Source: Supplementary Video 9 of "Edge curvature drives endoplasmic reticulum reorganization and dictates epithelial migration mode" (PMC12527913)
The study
The authors grow sheets of MDCK (dog kidney epithelial) cells around PDMS stencils, lift the stencils to leave gaps with edges of defined curvature, and film the cells moving into the gaps. They ask how structures inside the cells respond to the shape of the edge.

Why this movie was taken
It is a super-resolution (SoRa spinning disk, 100x objective, deconvolved) live view of the ER in cells at a convex edge; a companion movie shows a concave edge. The cells stably carry LifeAct (actin marker) and were transfected with mApple-Sec61β (general ER marker). The frames appear to show one channel, presumably the ER, in false colour, probably from teal (dim) to orange and white (bright); the caption does not explain the colours. No drug treatment is mentioned. Single panel, one frame every 3 min, clock from 00 to 60 min. No scale bar, edge outline or direction of migration is marked in the frames shown.

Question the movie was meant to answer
How do the form and position of the ER change over time in cells migrating at a convex edge?

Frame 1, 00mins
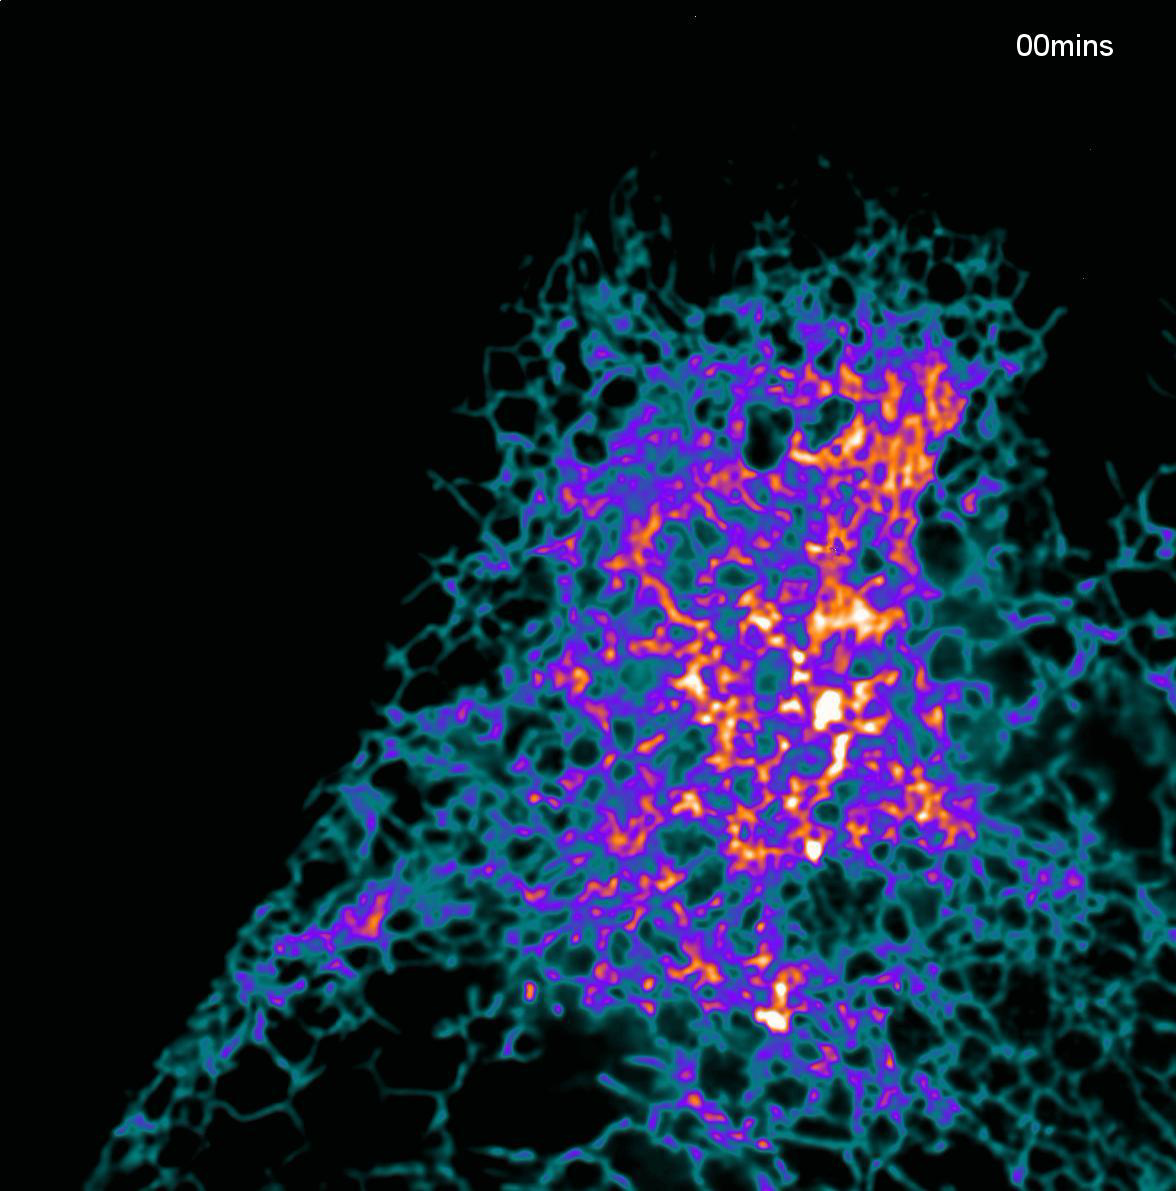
MDCK cells at a convex gap edge must bring their endoplasmic reticulum with them as they crawl. The ER is one continuous membrane system: sheets, typically rich in ribosomes, handle much of the secretory protein synthesis, while curved tubules extend outward for lipid exchange, calcium handling and organelle contacts. In other cells, reticulon-family proteins curve the tubules, atlastins fuse them at three-way junctions, and motors or growing microtubule tips pull them outward. In earlier work on MDCK gaps, convex edges favoured persistent crawling lamellipodia, whereas concave edges favoured continuous contractile actin cables (PMC4510701). The experiment asks whether the ER adapts as cells crawl from a convex edge.

At the start, the ER is already graded in form. Sec61β marks a dense, strong interior of tightly packed tubules and probably small sheets, giving way to an open polygonal mesh whose thin tubules end freely at the periphery. Several reach into the unlabelled space ahead of the mesh, perhaps into lamella that has no ER yet. Rounded gaps in the mesh are probably vacuoles or other organelles. The stronger central signal may partly reflect greater cell thickness. Without the actin channel, and because transfection can leave neighbours unlabelled, ER limits do not establish the free edge or migration direction.

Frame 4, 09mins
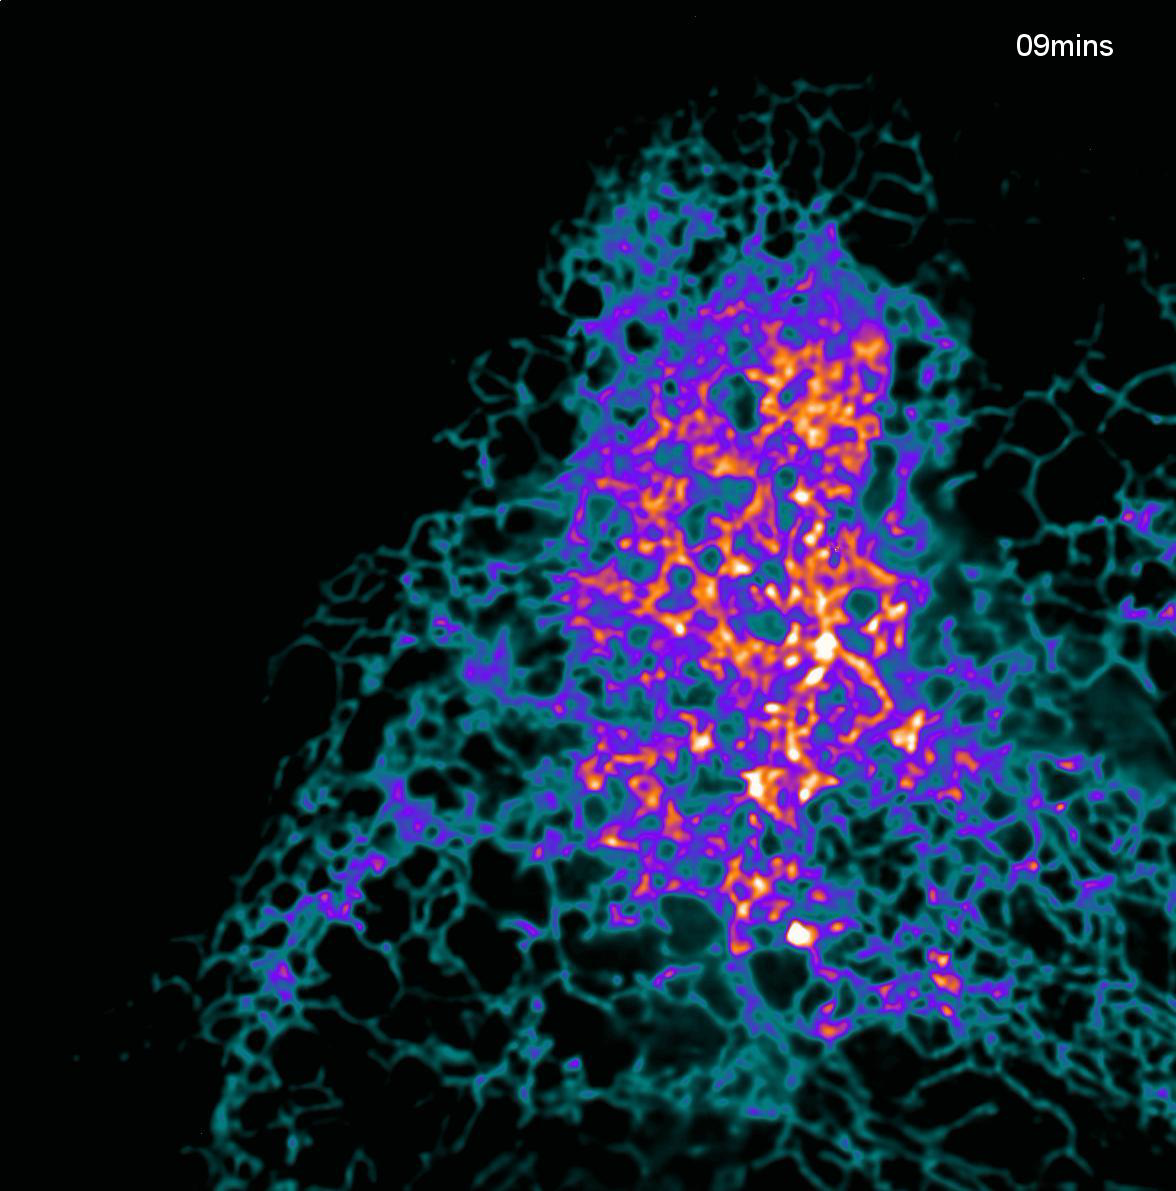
The ER advances as a connected body, probably carried by the crawling cell while its peripheral network is rebuilt. The foremost tubules move outward mainly over the first 6 min, then largely hold position as ragged, free-ended extensions give way to a rounded fan of polygonal mesh. The dense interior shifts the same way and narrows; a persistent bright patch at its opposite end moves a comparable distance, so this is more than the front stretching away from a fixed ER. Stage drift could contribute, but not explain the changed shape: along the flank, the straight ER border breaks into lobes, extending outward in one stretch and withdrawing lower down.

Tubule growth along microtubules and junction fusion could fill new cytoplasm, probably behind lamellipodia, while the interior is compacted or pulled along. Frames 3 min apart are too sparse to follow individual tubules, which in other cells rearrange within seconds. The coordinated shift now makes this leading fan the likely migration front, although actin is still needed to confirm it.

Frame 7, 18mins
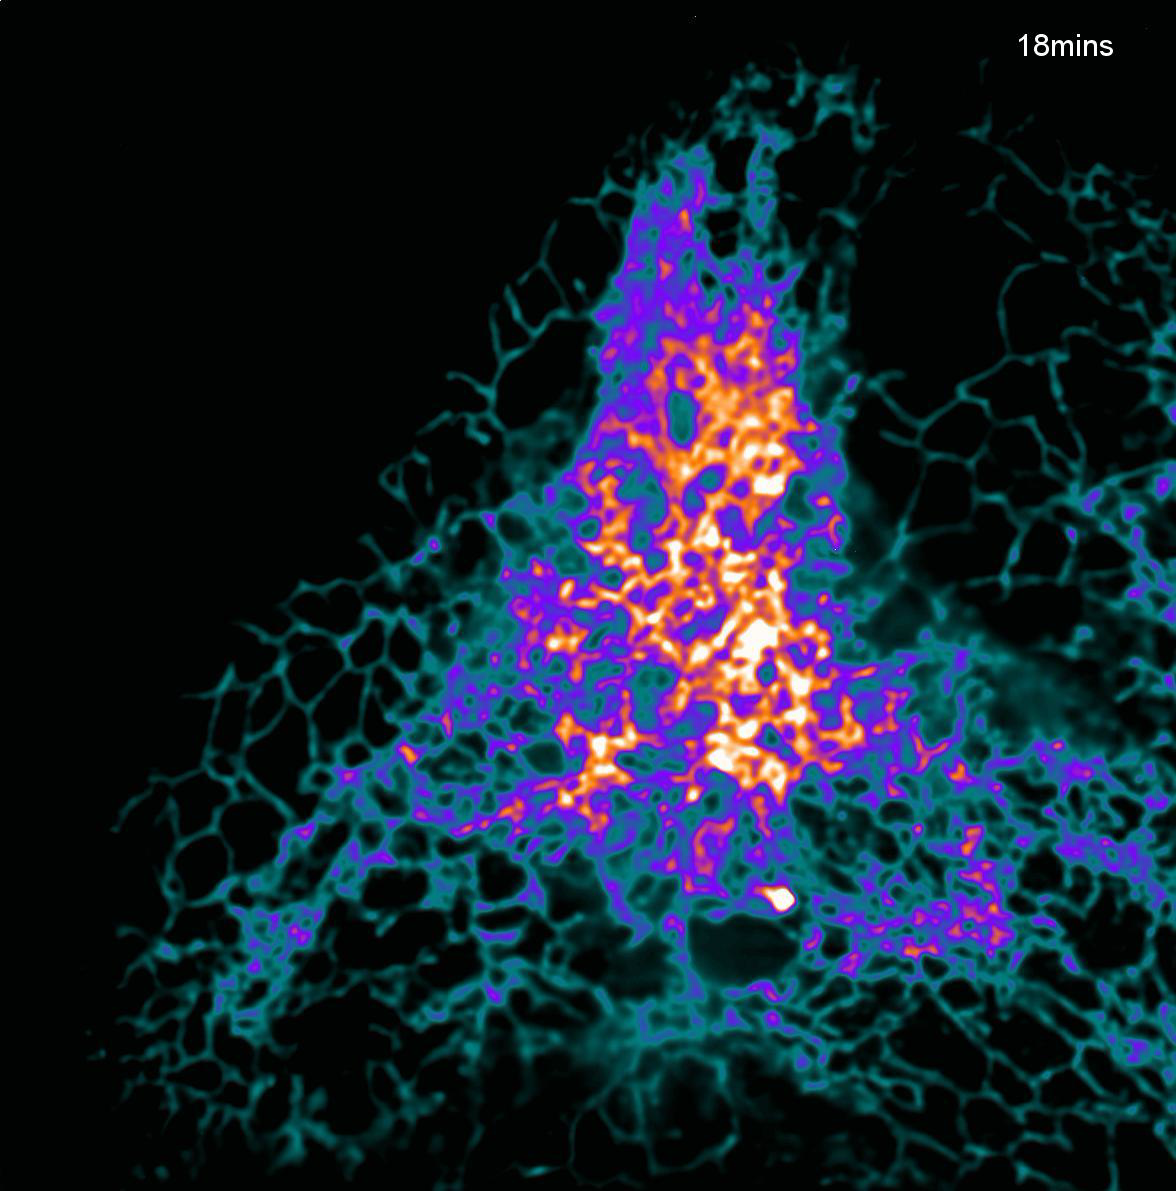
The ER is now being redistributed within the cell more than carried forward: the dense interior gathers into a tapered wedge while thin tubular network spreads into the flanks. Sec61β signal intensifies as this interior narrows, and a rounded gap near its front becomes an oval aligned with the long axis. Together these suggest sideways squeezing or axial tension, probably from actomyosin or neighbouring cells, though cell thickening could also raise the signal.

The foremost tubules barely advance, and their rounded fan shrinks into ragged clumps by 18 min. Meanwhile one flank's border spreads outward at a slow, even pace as large polygons, and after 12 min open mesh appears farther forward on the opposite side, possibly in a neighbouring cell. Tubules probably extend along microtubules into thin, lamella-like cytoplasm, leaving sheets and dense matrix behind.

This weakens my earlier reading of the fan as the single likely migration front; spreading is now mostly along the flanks.

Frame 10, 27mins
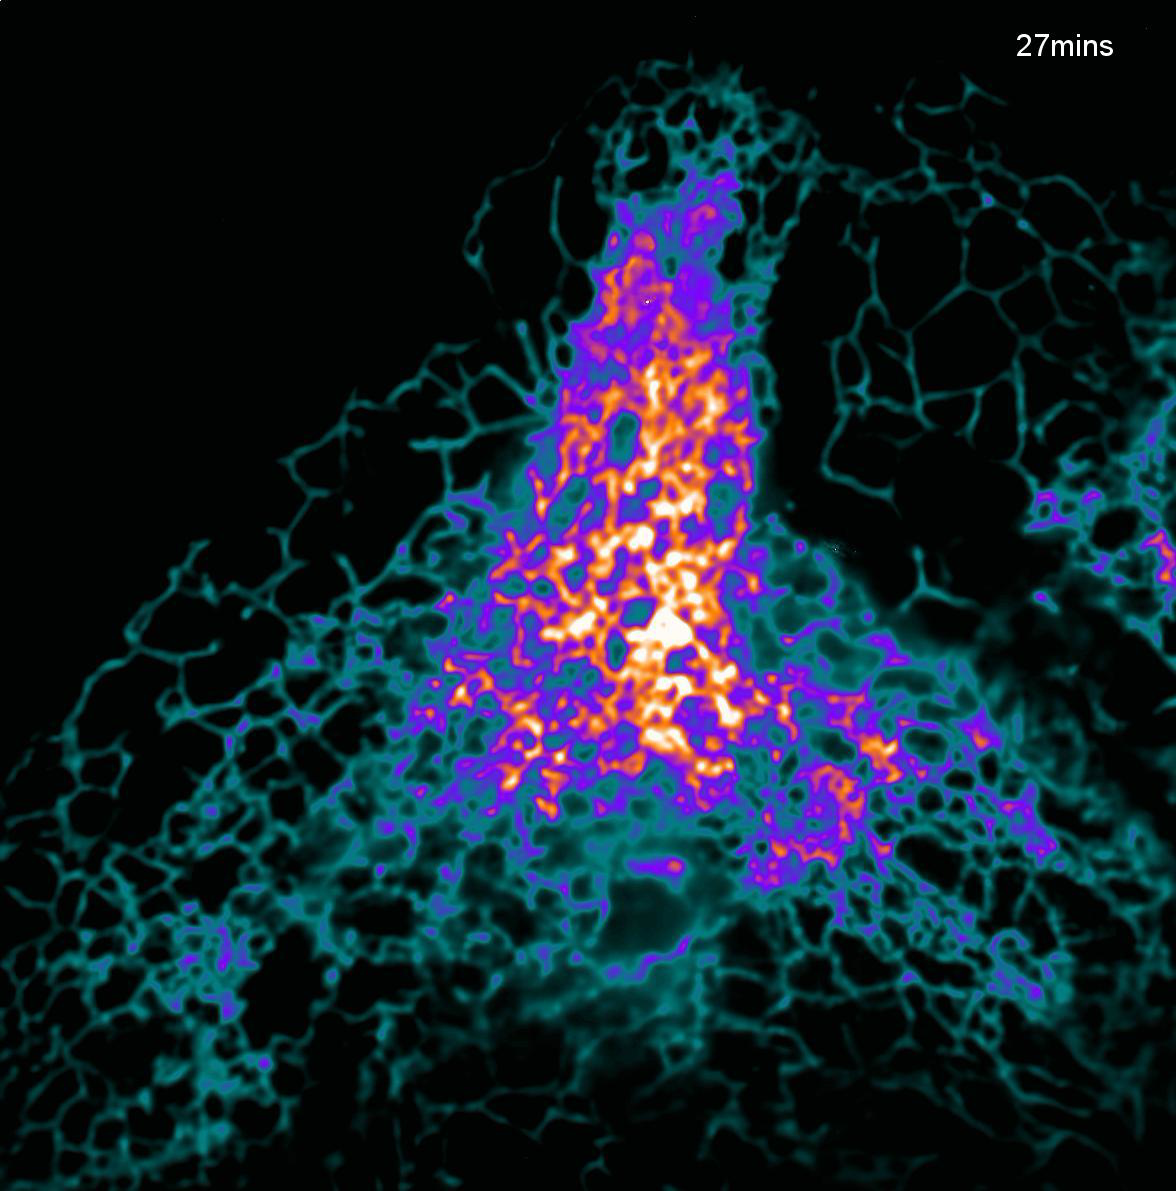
The cell's ER keeps broadening sideways while its core stays a compact wedge. On the flank facing unlabelled space, fine Sec61β network now takes up new ground nearly three times as fast as in the previous 9 min, at a fairly steady rate. By 27 min many outer tubules join in loops along the border, suggesting that tubule growth and fusion are filling newly spread, probably thin cytoplasm. The core shifts the same way but less, so drift alone cannot explain the spreading.

The tip gains almost no ground, yet its ragged clumps become a rounded cap of closed mesh, with denser ER behind it. The fan's earlier loss was therefore a remodelling phase, not lasting withdrawal. On the opposite side, a patch of dense ER near the base moves toward the core, probably with retrograde flow or motor-driven gathering.

Across the hazy boundary there, the probable neighbour's network stays open. One long, straight tubule reaches toward the boundary at 24 min and is gone by 27 min, showing how quickly single tubules turn over.

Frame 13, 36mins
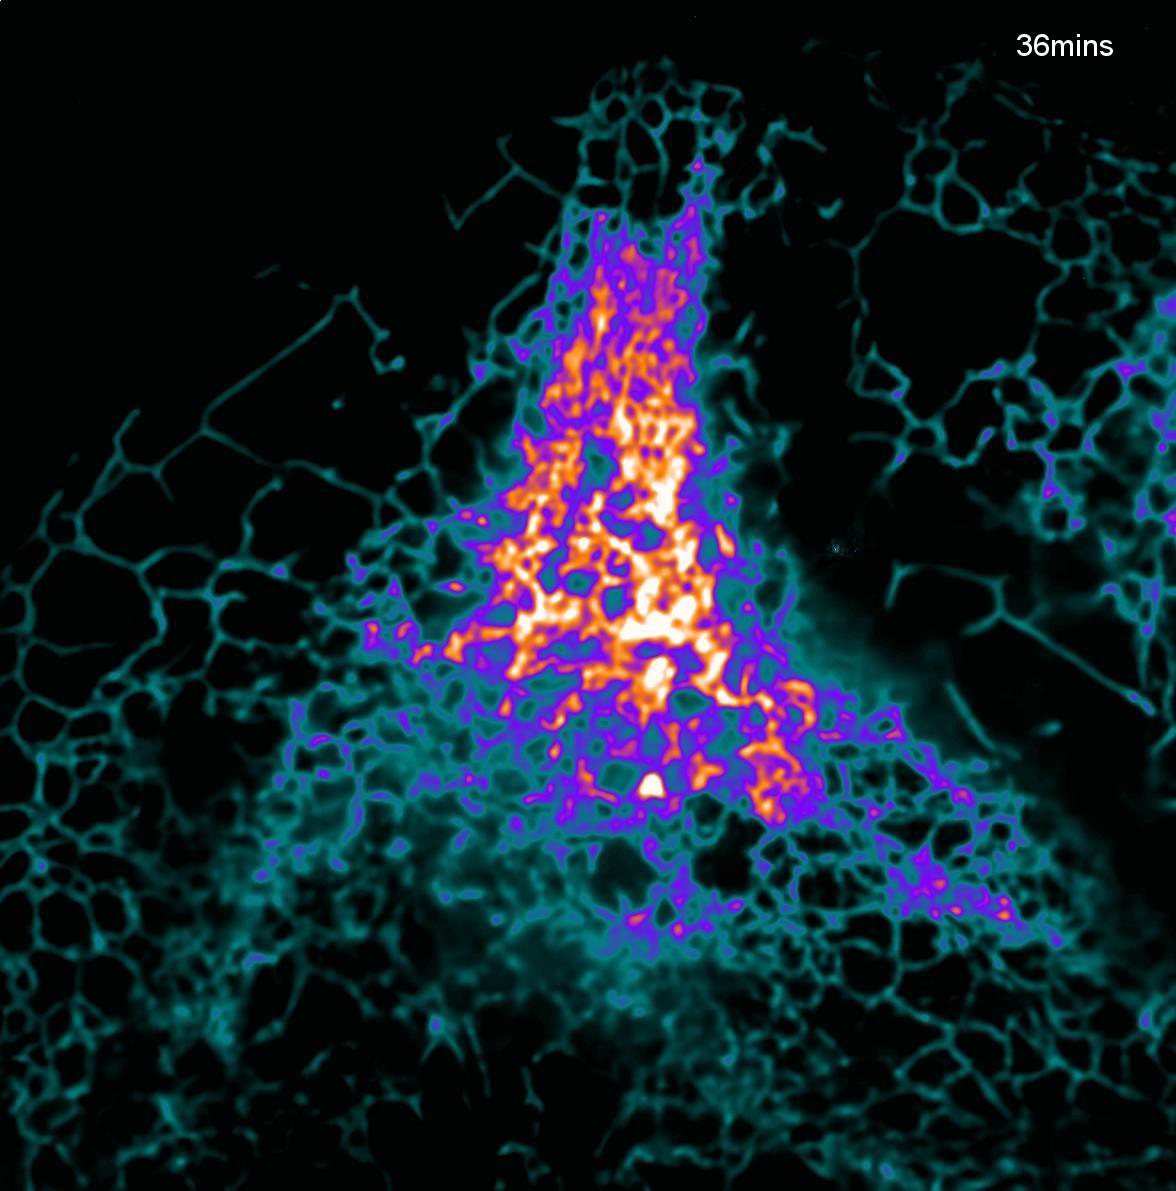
The cell keeps extending its ER into the flank facing unlabelled space, while the core stays dense and shifts a shorter way in that direction. Long, sparsely branched tubules with free ends lead at 30 and 33 min; by 36 min large polygons lie behind them and one long straight tubule spans the outer border. This order suggests extension along microtubules, then branching and fusion, probably in newly spread lamella.

The front of the core narrows further and its strands run lengthwise, consistent with continued axial tension or lateral squeezing. Dense ER withdraws slightly from the tip, leaving an open polygonal cap with no net advance. At the base, the dense patch on the opposite side comes to abut the core.

Across the hazy boundary, several meshes give way to one large opening. Long tubules seem to touch the core's margin at 30 and 33 min but are detached by 36 min. If these contacts were real, my "neighbour" may be the same cell, since ER is not normally continuous between cells; overlapping cells could look similar.

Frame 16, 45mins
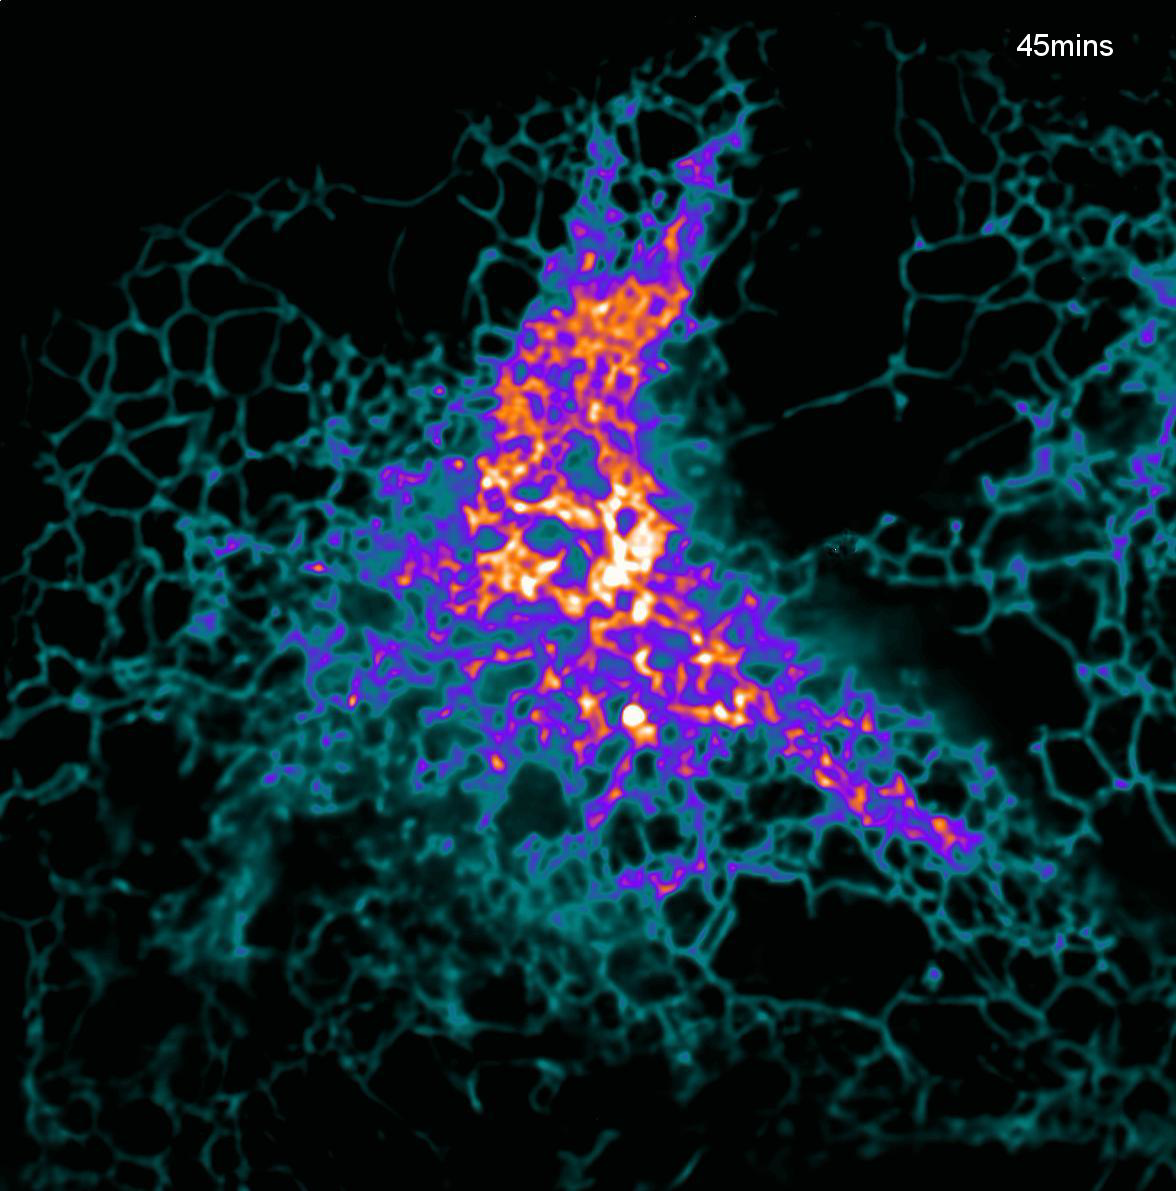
The cell's spreading flank now closes much of its lag behind the tip, and its ER lines one broad arc, probably behind a wide lamella. Long tubules fan outward at 39 and 42 min; by 45 min closed polygons fill much of the flank and a thin tubule bridges toward the tip, leaving one large empty bay. Finer mesh thickens behind this border, supporting outgrowth followed by branching and fusion.

The interior follows: the bright spot at its base moves forward, mostly after 42 min, while strong ER at the front holds or gains ground and moderately dense strands enter the tip's cap. The core thus shortens from the rear, and it tilts as its middle swings toward the flank while its front shifts less, rather than simply drifting. Toward the rear, the basal patch joins the core as an oblique strand, perhaps drawn out under tension, and nearby meshes open into large voids, suggesting network is lost or redistributed there.

Across the hazy boundary, new tubules subdivide the large opening at 39 min, but a wide space lies beside the core again by 45 min. Sharp tubules meet the core's blurred margin at 39 and 45 min. Thin lamella lying under an overhanging core, or one shared cell, could give this picture, so whether this is a separate cell remains unresolved.

